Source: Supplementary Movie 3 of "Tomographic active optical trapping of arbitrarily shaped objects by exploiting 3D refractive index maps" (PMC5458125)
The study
The authors combine optical diffraction tomography, which measures a sample's 3D refractive index, with holographic optical tweezers. The trapping light is shaped in 3D from the measured map after translating, rotating or folding that map by computer. They test this on plastic particles and cells.

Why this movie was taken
It is the single-cell test on a human red blood cell from a healthy donor, in buffered saline with albumin on a coated coverslip. The cell starts face-on to the optical axis. The trapping beam (1,064 nm, 80 mW at the sample) is updated during the recording with new target orientations or shapes; the beam is not shown. Single panel: 3D rendering of refractive index, no fluorescent label; the meaning of the red shades is not stated. The x, y, z axes at bottom left show the viewing direction, which differs between the first and last frames, so the viewpoint itself changes. Tomograms were acquired at 100 Hz; no clock or scale bar is visible, and playback speed is not stated.

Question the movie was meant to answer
How do the cell's orientation and shape behave when the target pattern of the trapping light is changed?

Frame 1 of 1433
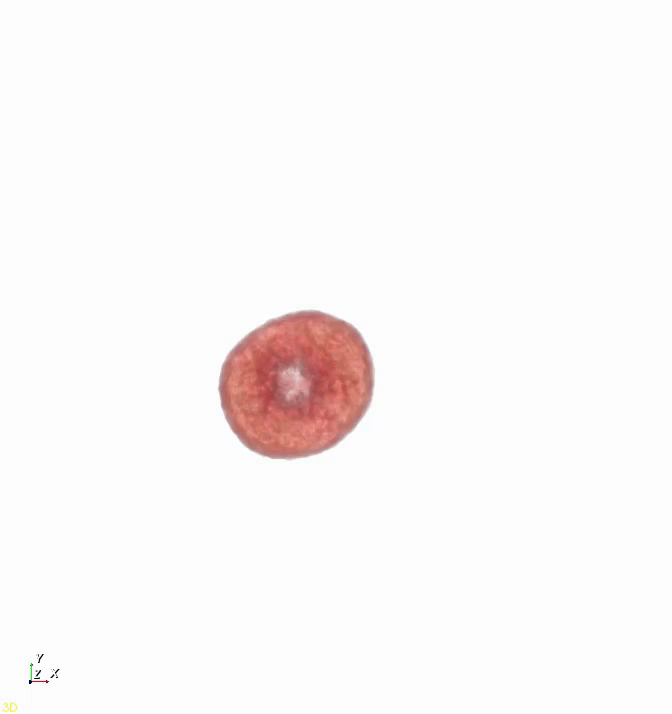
A human red blood cell is a bag of concentrated haemoglobin, with no nucleus or internal scaffold, wrapped in a lipid bilayer that is pinned to a thin spectrin-actin network. Haemoglobin raises the cell's refractive index above that of the saline, which gives both the contrast here and the handle the trapping light pulls on. The membrane strongly resists changes in area, but the spectrin network shears easily and the bilayer bends easily. With more surface than its volume needs, the cell settles as a biconcave disc, and in the circulation this slack lets it fold through narrow capillaries and recover. The experiment asks whether light shaped from the cell's own index map can turn it as a whole, and whether a folded target can make the membrane and its skeleton yield.

At the start the cell is an intact disc lying face-on, seen along z. Its thick, haemoglobin-rich rim surrounds a pale centre, which fits the thin dimple where the two membrane faces come closest. The outline is smooth, without spicules, but slightly oval; this could be a small tilt, natural variation or mild deformation by the trap, and one frame cannot separate these.

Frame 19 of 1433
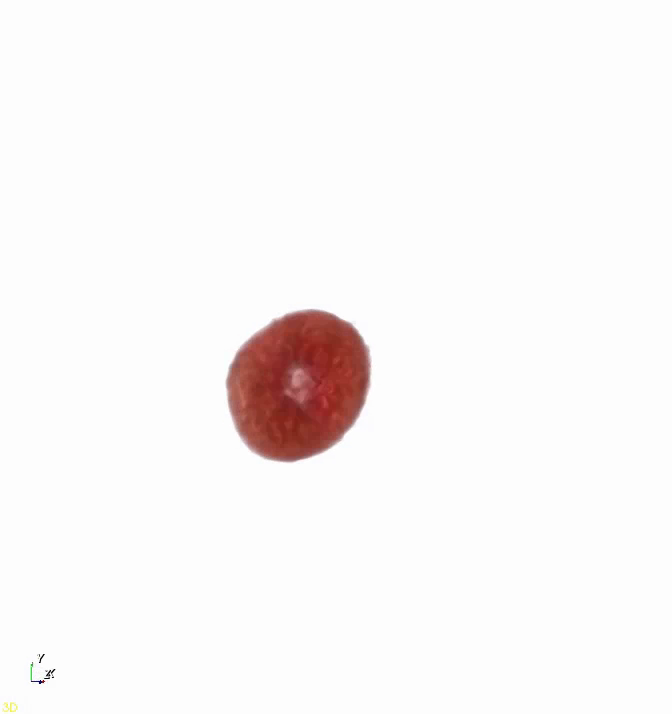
The red blood cell shows no response that can be credited to the trap over this interval; it remains an intact, smooth-edged disc. The x, y, z axes swing around y at the same time as the cell narrows along x while keeping its height, so the viewer is moving around the cell and foreshortening explains the narrower outline without any active turning or squeezing. A small real tilt hidden beneath the camera move cannot be excluded.

The darker cell body is not evidence of haemoglobin becoming concentrated: an oblique line of sight probably crosses more of the haemoglobin-rich rim, and the rendering's shading may add to this. The pale dimple shrinks but persists, as expected if the near side of the rim begins to overlap it, so the biconcave form seems to be held. The slight ovalness seen at the start remains unexplained, since this change of view does not separate its possible causes.

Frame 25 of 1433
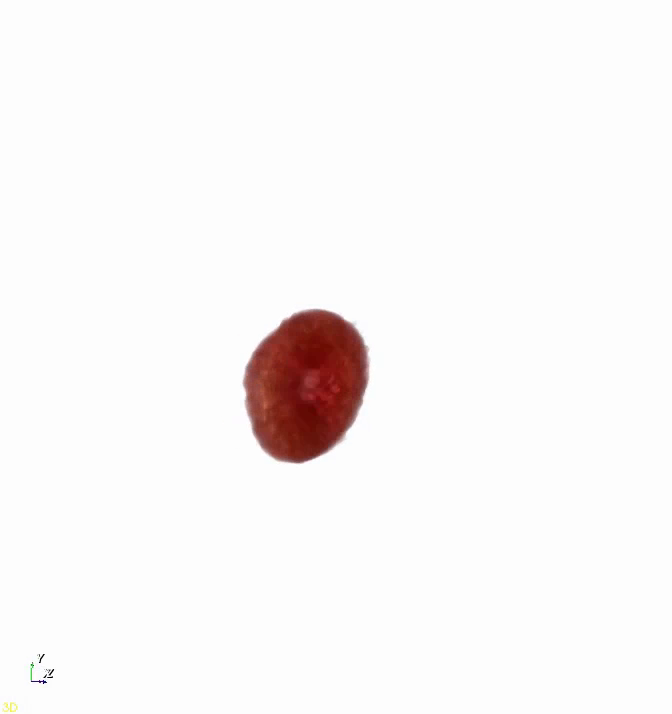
The red blood cell still shows no response attributable to the trap. It keeps narrowing across its width while its height along y stays the same, in step with the axes swinging further around y, so the moving viewpoint remains sufficient explanation. The constant height also gives a mechanical argument: a membrane that shears easily but resists area change would probably lengthen along another direction if squeezed, and no lengthening appears along y. Lengthening along the line of sight would be hidden, so this weakens squeezing without excluding it.

The pale dimple has faded further, consistent with more of the haemoglobin-filled rim coming into the line of sight rather than the dimple filling in. The slightly rougher edge lacks distinct spicules and is too fine to read as echinocyte formation; the rendering could produce it. Tomography often resolves depth less well than width, so the emerging side view may exaggerate cell thickness.

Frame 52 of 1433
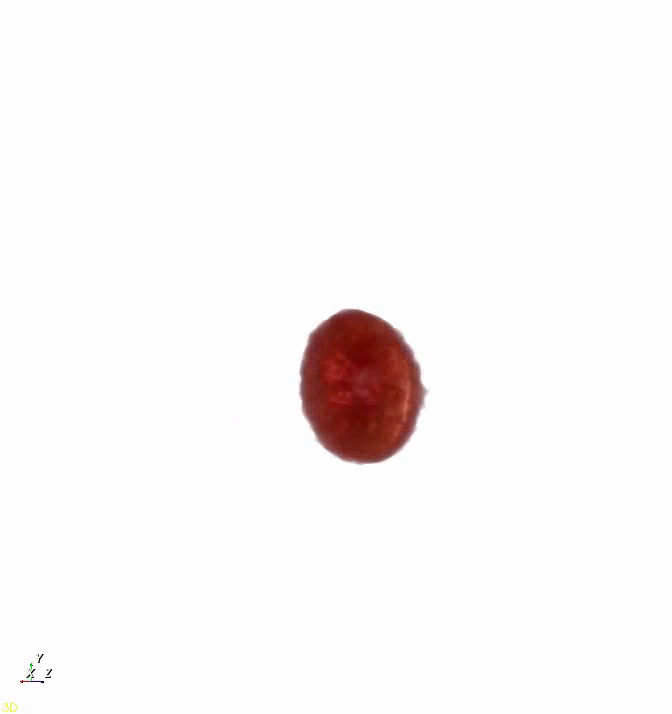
The red blood cell is seen edge-on for the first time, and its flattened disc form shows directly; there is still no trap response to credit. As the axes pass through a view along x, the cell narrows to about half its height along y, then broadens again from the other side to nearly its earlier width, with its height almost unchanged. Half the height is thick for a resting red cell, so poor depth resolution probably stretches it along z. The dimples do not show in this profile, as expected when the haemoglobin-rich rim hides them.

The cell's lean is mirrored on the far side, as expected for a fixed body seen from the two sides, and its sideways shift is explained the same way. Edge-on it leans by only about 5°, too little to shorten its face noticeably. The ovalness noted at the start therefore more likely lies in the plane of the disc, which favours natural shape variation or mild trap deformation over a tilt.

A lighter centre with a darker surround is visible here too, consistent with a dimple on this face and an intact biconcave form, though internal shading makes that tentative.

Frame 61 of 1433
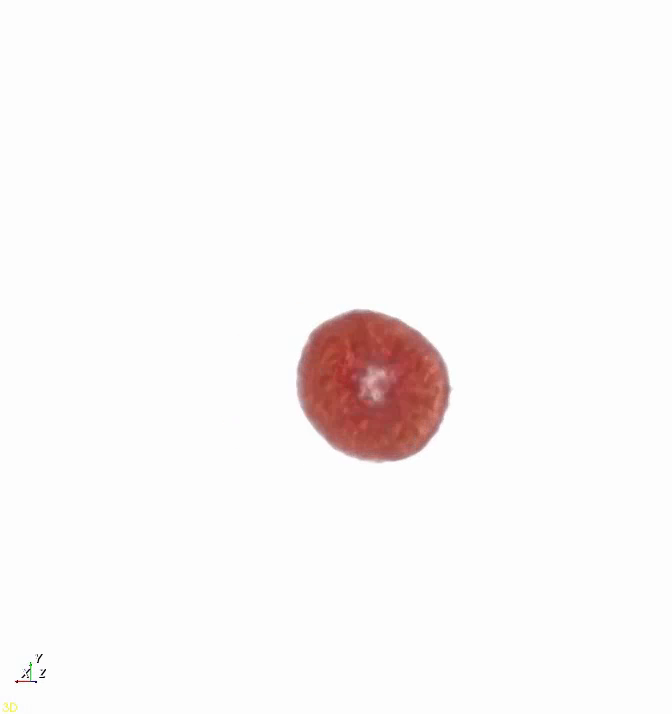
The red blood cell is still a resting disc with no visible response to the trap. It broadens from a narrow oval to nearly round while its height along y holds steady, as the axes show z swinging back toward the line of sight, so the reverse face is simply opening to view. Regaining its breadth this way argues that the earlier narrowing was foreshortening, not squeezing.

The pale centre sharpens and the haemoglobin-rich body lightens together, as expected when the line of sight crosses the thin middle directly and less of the rim obliquely. Because the rendering is translucent, this confirms a thin centre but does not independently show a dimple on this face, as I suggested earlier. The slanted ovalness persists, supporting an in-plane asymmetry. The outline has also smoothed, leaving only a tiny edge point, so the roughness probably came from poorer depth resolution rather than spicules formed by the membrane and its spectrin skeleton.

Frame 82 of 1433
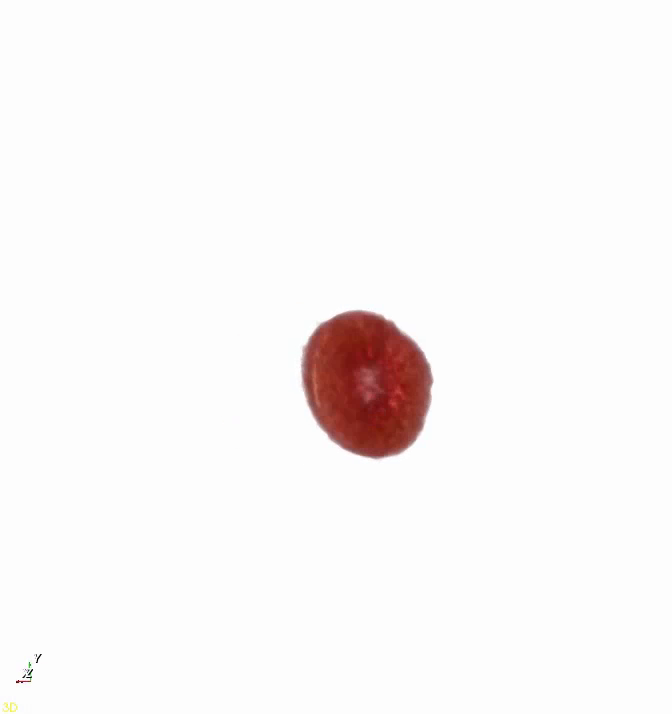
The red blood cell still holds its resting biconcave form, with no response to credit to the trap. It opens to its fullest, roundest face and then narrows across x, faster near the end, while its height along y barely changes. The axes swing past face-on over the same interval, so the moving viewpoint accounts for the narrowing. The slanted ovalness survives the face-on view, supporting an asymmetry in the disc itself.

The cell body lightens and then darkens again, even near face-on where its width hardly changes. The path through haemoglobin would change little over so small a turn, so my earlier notes gave path length too much weight: the rendering's shading probably dominates. The pale centre shrinks and dims but persists, consistent with a maintained thin middle. Slight edge roughness and a shallow shoulder return with the oblique view, favouring limited depth resolution or the tilted rim's contour over membrane buckling, though a small local deformation cannot be excluded.

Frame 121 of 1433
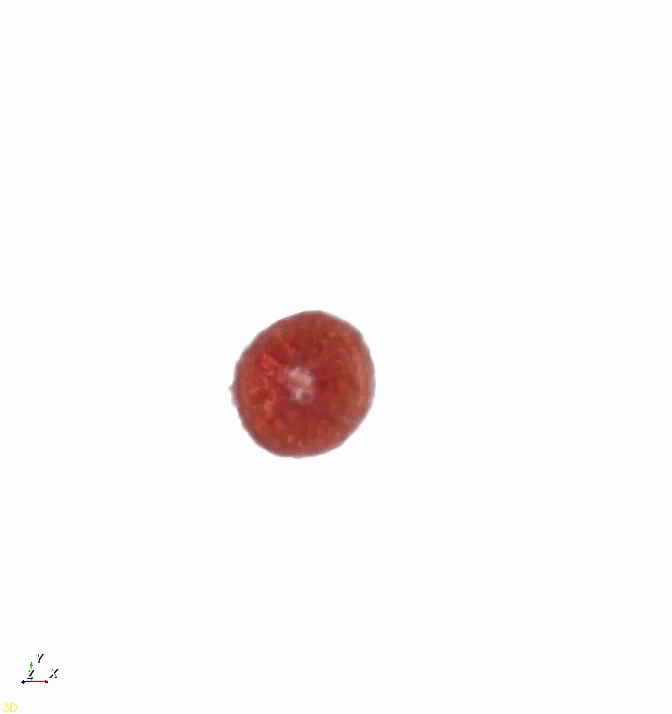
The red blood cell passes edge-on a second time and reopens as an intact biconcave disc, with no trap response to credit. It narrows to about half its height along y and then broadens, while that height holds; the x axis has reversed again, so the viewpoint has come back round to roughly the starting side, and the cell's lean has mirrored once more. The same thin profile from opposite sides, and a return to nearly the same outline, suggest that the membrane and spectrin skeleton have not been reshaped, although views taken from one static tomogram would look the same.

The tiny point on the rim sits at the same height as before but on the opposite side, as a fixed feature would. It could be a small membrane bump or a reconstruction flaw in the tomogram, so my attribution of all the edge roughness to the oblique view was too broad. A single point is not echinocyte crenation, which raises spicules over the whole surface. The pale thin centre is clear again, while the mottling around it is probably rendering noise, since haemoglobin normally fills the cell evenly.

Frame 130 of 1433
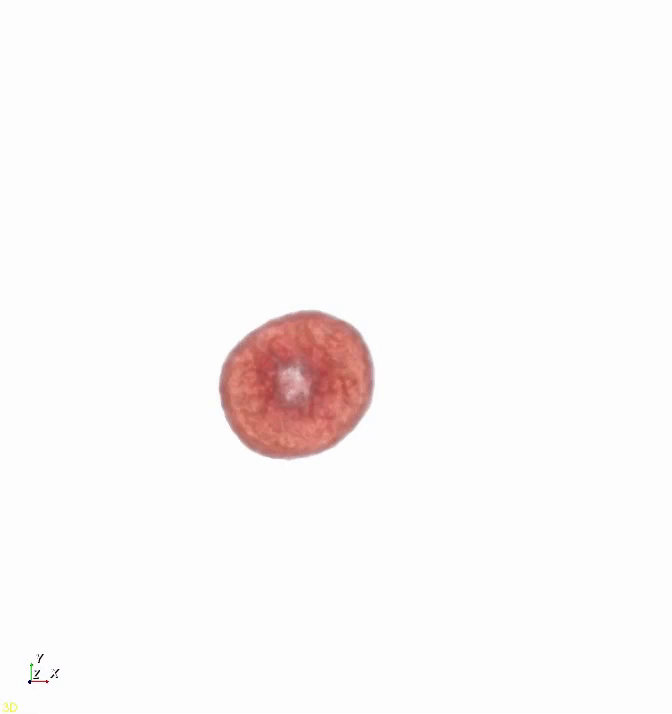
The red blood cell is still a resting biconcave disc, and it is now face-on again, with no trap response to credit. It broadens across x while its height along y barely changes, as the z axis swings back toward the viewer, so the disc is opening to view rather than being stretched. A real in-plane stretch would probably have shortened it along y, because the membrane shears at nearly constant area. The slanted ovalness remains, so it is still best read as the cell's own shape or a mild, steady trap deformation.

The pale centre widens and clears, as expected when the line of sight runs straight through the thin middle. The tiny rim point dwindles and is gone by face-on, so it probably lies above or below the disc's widest contour. That fits a depth-related reconstruction flaw better than a spicule pointing outward in the disc plane, though a small off-plane bump remains possible. This face-on view gives a baseline for judging real turning or folding.

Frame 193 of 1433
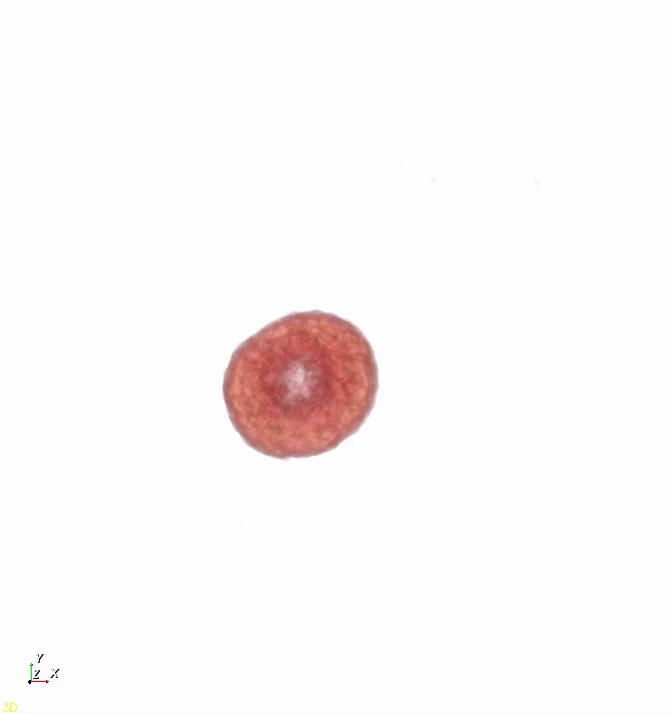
The red blood cell holds its face-on orientation and biconcave form, with no turning or folding yet. The axes are now still, so any movement belongs to the cell or its reconstruction, not the viewpoint. The mottling inside the cell and faint specks in the saline change from frame to frame, so successive tomograms are probably now being shown. The earlier camera tour was probably one static tomogram, so its lack of response said little about the trap.

The cell shifts by only a few percent of its width along x, mostly late, while its breadth and height hold. That fits a cell loosely held near its target, jostled by thermal motion or slightly repositioned by the light. The pale thin centre persists, its border fuzzier. The edge is finely rough even face-on, so oblique viewing cannot be the whole cause; reconstruction noise is likelier than spicules, and thermal membrane flicker may contribute. The slanted ovalness persists, and slight flattening of one flank is too small to call deformation.

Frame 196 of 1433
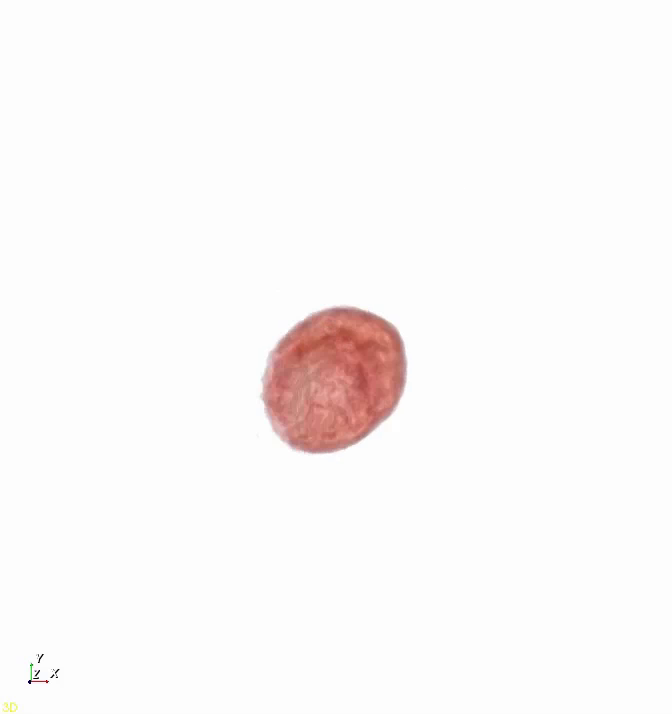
The red blood cell now makes its first movement that belongs to the cell and not the viewpoint: with the axes fixed, it jumps along +x by about a fifth of its width within two frames, then holds. It also seems to tilt. The outline narrows by roughly 7% along x with little change along y, and the pale thin centre gives way to a broad, off-centre light area bounded on the far side by a dark arc, as expected if the dimple is seen obliquely and one of its walls catches the rendering's shading.

A new or shifted light pattern pulling on the haemoglobin-rich body and applying a torque would explain this, but the beam is hidden and such an abrupt change could also be a cut between recordings. A partial change toward a cup shape would also move the dimple, so tilt is the likelier reading, not a certain one. The smooth, unbroken rim argues against folding so far.

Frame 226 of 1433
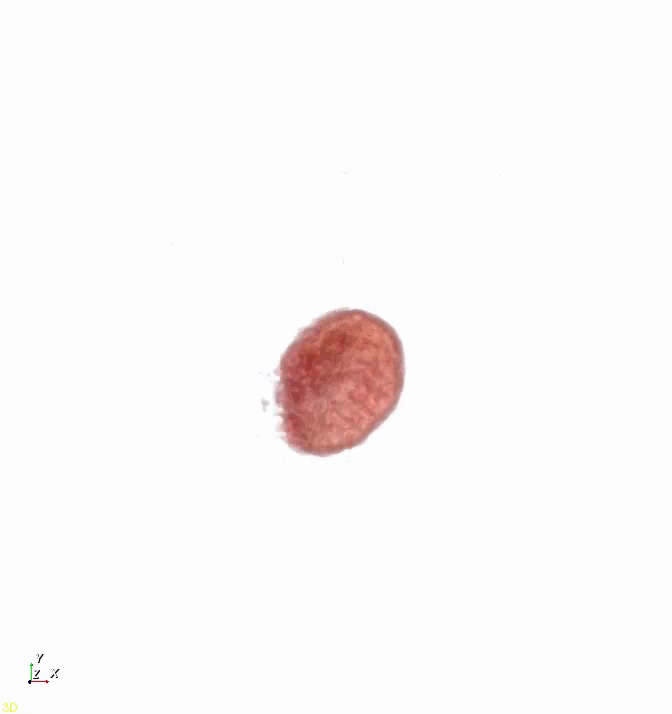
The red blood cell holds its new pose for most of the interval, then appears to turn further in a second abrupt step near the end. With the axes fixed, it narrows along x by about 12% while its height along y stays the same, and the dark dimple wall gives way to a dark patch on the upper −x flank. Holding and then stepping is what a rigid turn roughly about y would look like if the hidden light target were updated and its torque rotated the whole disc. The unchanged height argues against simple in-plane squeezing, but a fold in depth could also narrow the cell.

Nearly all the narrowing is on the −x side, where the rim turns ragged and fragments remain near its former position. Some of the rim has therefore probably dropped below the rendering threshold, through poor depth resolution or motion during acquisition, so the width overstates the turn. The body keeps its deep contrast, which argues against lysis and haemoglobin loss.

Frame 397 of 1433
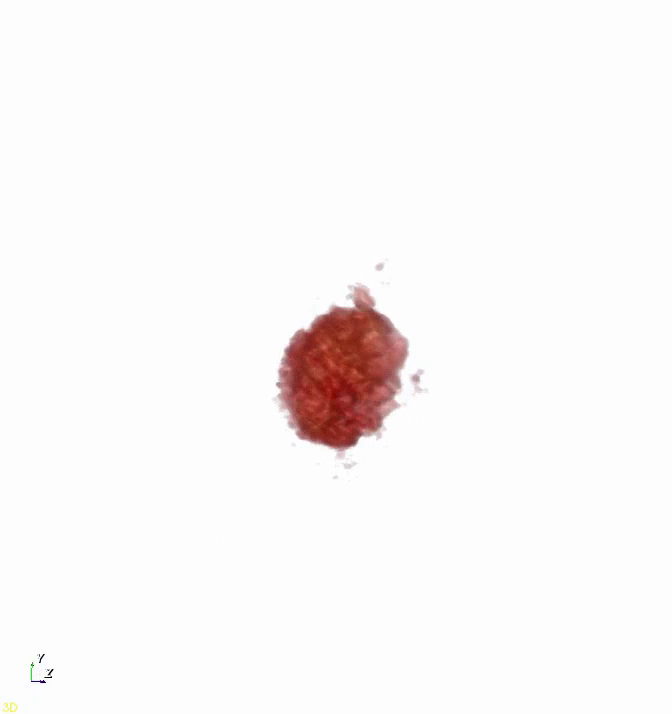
The red blood cell turns until it stands nearly on edge to the beam, in a run of short steps with pauses between them. The axes stay still, looking along z, until about frame 380, so this movement belongs to the cell. Its face narrows further near frames 259, 285, 319 and 346–360, and its width along x falls from about 85% of its height along y to about half. The height dips by a few percent and then recovers. The regular spacing, about 30 frames, is what updated light targets would give, each applying a torque about y to the haemoglobin-rich disc. Ordinary single-beam tweezers are also predicted to turn a red cell edge-on [PMC9867239], so the stepping points to the targets better than the final pose does.

The far flank frays, and near frame 325 a bulge sits low on −x beneath a straight upper flank, so a passing tilt or mild bend cannot be excluded. By about 360 the cell is a smooth, thin profile leaning slightly about z.

The viewpoint then swings round y, and in an oblique view the cell already reaches far along z, as an on-edge disc should, although poor depth resolution stretches it there. The ragged rim, pale tuft and detached specks are probably reconstruction noise. The strong contrast argues against lysis.

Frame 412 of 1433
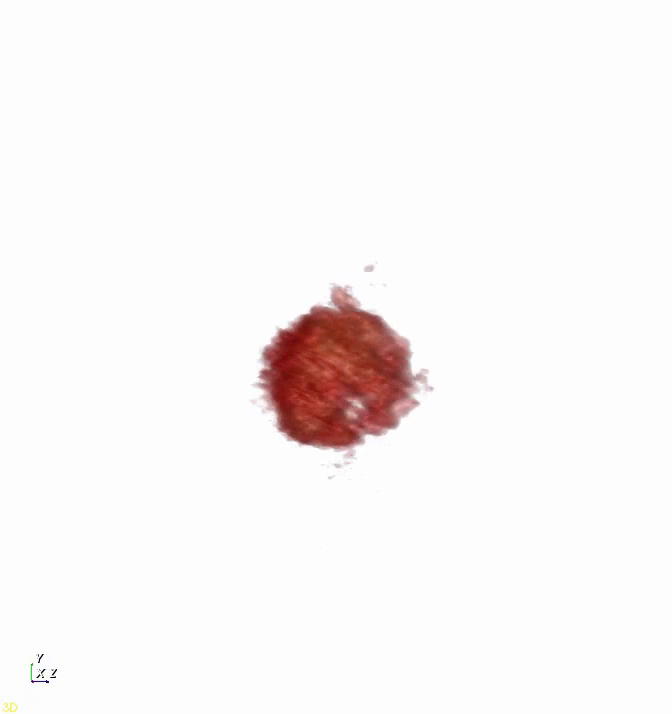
The red blood cell now shows more clearly that it has been turned as a whole: its broad face opens toward x, so the disc probably stands close to on edge to the trapping beam. It broadens by about a fifth while its height along y holds, quickly at first and then hardly at all, as the axes swing to a view along x. Tuft, specks and body texture move together, so this is probably one static tomogram and shows the result of the turn, not fresh motion.

A pale gap opens off-centre, toward +z and low on y. It may be the thin dimple seen more squarely, where little haemoglobin leaves the signal below the rendering threshold, but its ragged edge also fits a reconstruction gap. A membrane hole is unlikely, since lysis would let haemoglobin escape and the contrast remains strong. The breadth, about equal to the height, probably includes stretching along z from poor depth resolution, so a mild bend remains possible.

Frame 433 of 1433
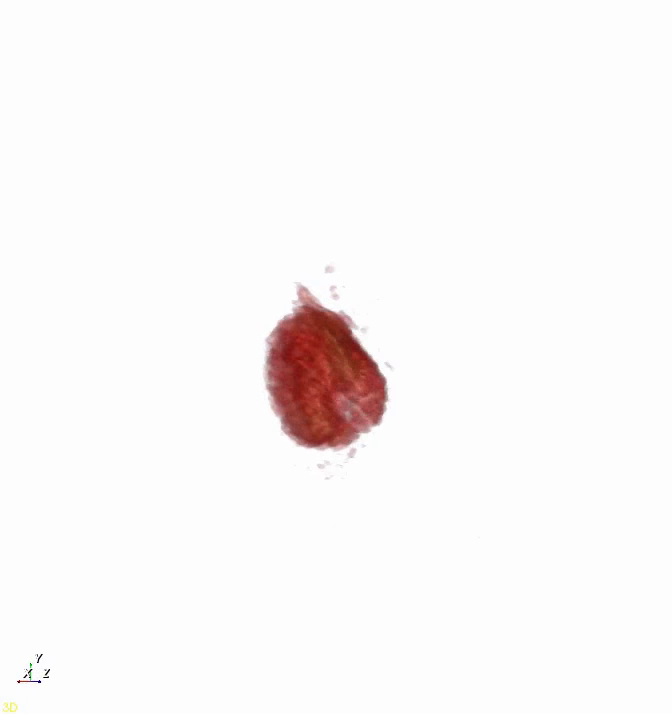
The red blood cell shows no new trap response; the moving viewpoint instead shows that the turned cell has stayed a flattened body. As the axes swing from nearly along x to midway between x and z, the cell narrows by about a fifth while its height along y holds. A cell rounded into a ball would look equally wide from both directions, whereas a disc standing on edge to the trapping beam should foreshorten this way. This strengthens the case that torque turned the whole cell, with the spectrin-supported membrane largely keeping its shape.

The tuft and specks shift with the body, so this is probably still one static tomogram. The pale gap clouds over as haemoglobin-rich material overlaps it, fitting a thin region or reconstruction gap seen obliquely, not a membrane hole resealing. A straight, slanting upper flank comes into view; the original in-plane asymmetry, an extra tilt or a mild bend could explain it, so partial folding remains open.

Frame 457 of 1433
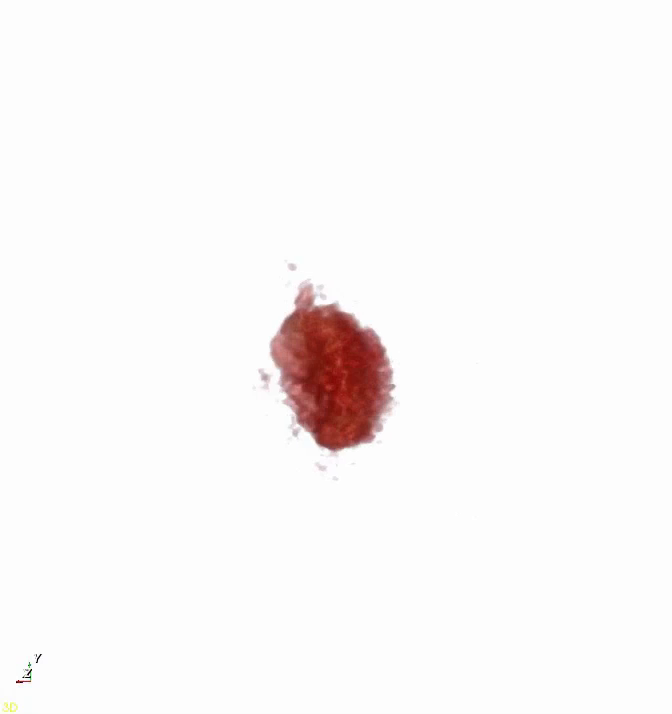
The red blood cell is now seen straight along z, from its far side, and it is thin: its width along x is less than half its height along y. Set against its broad face in the view along x, this shows that the disc does stand close to on edge to the trapping beam. There is no new trap response. Both dimensions lie across the beam, where this imaging resolves best, so depth blur cannot explain the thin profile. The long axis leans only slightly about z.

As the viewpoint moves on to an oblique angle beyond z, the cell broadens again to almost exactly its earlier width, with its height along y unchanged. A disc standing on edge should look about equally wide from matching angles on either side of z, whereas one turned only partway should look broad from one side and narrow from the other.

The straight upper flank and pale gap have left view, and a paler lobe projects beside a dark, haemoglobin-rich body. It is probably rim with little material overlapping it, though an asymmetric bend remains possible. The tuft persists while specks change sides around it, as expected for fixed features of one tomogram.

